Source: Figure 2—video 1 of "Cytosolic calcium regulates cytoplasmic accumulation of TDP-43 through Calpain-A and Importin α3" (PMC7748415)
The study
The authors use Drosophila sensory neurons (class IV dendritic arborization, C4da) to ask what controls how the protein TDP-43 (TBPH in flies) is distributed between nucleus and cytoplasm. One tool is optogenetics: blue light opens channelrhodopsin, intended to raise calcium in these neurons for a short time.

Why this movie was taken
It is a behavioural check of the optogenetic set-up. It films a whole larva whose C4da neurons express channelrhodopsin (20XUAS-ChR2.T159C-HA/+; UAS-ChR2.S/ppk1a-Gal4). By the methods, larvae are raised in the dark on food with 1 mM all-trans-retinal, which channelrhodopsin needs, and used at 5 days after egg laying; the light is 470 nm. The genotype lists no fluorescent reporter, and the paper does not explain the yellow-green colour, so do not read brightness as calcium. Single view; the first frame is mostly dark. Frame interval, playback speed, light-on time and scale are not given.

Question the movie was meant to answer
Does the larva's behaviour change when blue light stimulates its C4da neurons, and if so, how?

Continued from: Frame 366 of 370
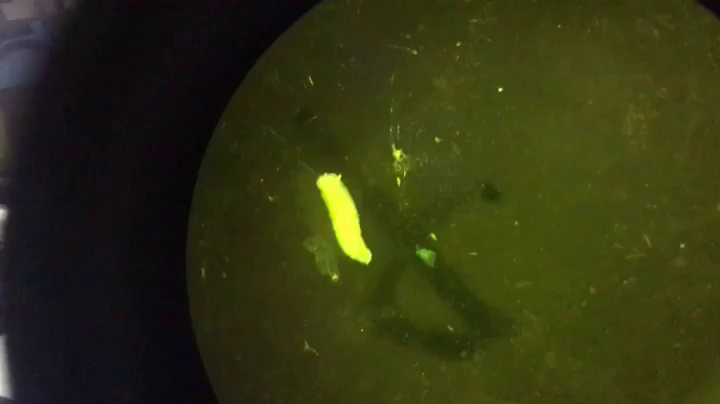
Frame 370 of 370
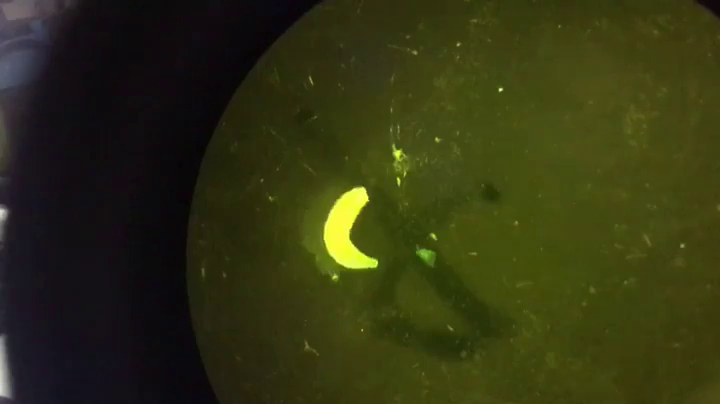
The larva repeats a bend already seen: these four frames replay frames 305 to 308, so they add no new bout of escape. In them the tapered end, probably the head, hooks inward, the blunt end swings toward the same flank, and the C is formed within two frames and then held. Longitudinal muscles along the inner side probably contracted almost together, as C4da drive to the escape circuit would produce, but this was one event filmed once. The small shift toward the pale debris is likewise part of the lateral escape already described, and the response cannot be said to last beyond frame 365.

Overall, the larva changed from pausing and slow movement to repeated strong bending within a few frames of the light, consistent with nociceptive escape. Sideways travel in a maintained C, and a tail projection that changes margin, make partial rolling likely. A complete turn of the trunk was never followed, recovery in the dark was not filmed, and crediting channelrhodopsin still needs no-retinal or no-channel controls.

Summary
C4da neurons lie beneath the larval epidermis and, in other work, act as nociceptors that drive bending, rolling and fast crawling. Here channelrhodopsin should let blue light depolarise them directly, so central circuits and body-wall muscles give the visible readout. Times are frame numbers, because no interval is given.

In frames 4–46 the larva held a shallow curve, shifted slowly, probably backwards, and cast its probable head. The stimulus probably began at frame 47, when the whole animal brightened; the "Light on" label appears at 51. The head drew in from frame 49, a deep C formed by about 63, and by 92 the larva had bent the other way. Reversals and straightening followed through 231, and deep bending returned by 278. Sideways movement with the bend kept on one flank followed in 278–325. A pivot about the head (325–362) gave way to a swing about the tail (365). Frames 366–370 replay 304–308 without the label, so the record of the response ends at 365. Longitudinal muscles on one flank or the other probably drove each bend.

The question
Yes, this larva's behaviour changes under blue light: slow movement and pauses (frames 4–46) give way within a few frames to repeated, vigorous C-bending and thrashing (49–365). Partial rolling is also likely (142–184 and 278–362): the larva travels at right angles to its body with the C kept, which is how rolling is recognised in other work (PMC11357356), and the probable spiracles change margin. Glare hides trunk landmarks, so a complete turn was not followed, and sustained fast crawling was not seen.

The movie answers the behavioural question clearly for one animal, but only partly shows that C4da neurons are responsible. Larvae sense strong blue light natively, partly through C4da neurons (PMC7605633), and no control without retinal or channelrhodopsin is shown. Recovery in darkness is missing. Calcium is not measured here; in the companion movie RGECO signal along the processes of one C4da neuron with the same channels and driver nearly doubles at light-on. Blue light can itself brighten R-GECO1 (PMC3586699), so that too needs a channel-free control.

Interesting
1. The larva bends in bouts and sometimes switches flank under continued light (by 92, then through 278, and 365). Left and right escape circuits may compete while sensory drive stays on. I am confident of the switching, but not of the cause. Imaging motor neurons on both sides, or lighting one flank, could test it.

2. The larva ends up nearly two body lengths, about seven body widths, from its starting place by 365, mostly toward the convex side of its later bends. Meanwhile the tail projection moves from the concave to the convex margin within one maintained bend (303–324) and back (332–360). Rolling without slipping over that whole distance would take about two turns, but swings add to it. The displacement is clear, tail rotation likely, whole-body rotation unproven. Dorsal marks filmed under infrared would settle it.

3. Strong bending persists through the labelled light period, suggesting that C4da drive resists fading. The T159C channel passes larger currents than the wild type but still desensitises in cultured cells (PMC4047080), so persistence may lie in the neurons or circuits instead. Confidence is moderate. Timed light with C4da recordings and no-retinal controls would test this.

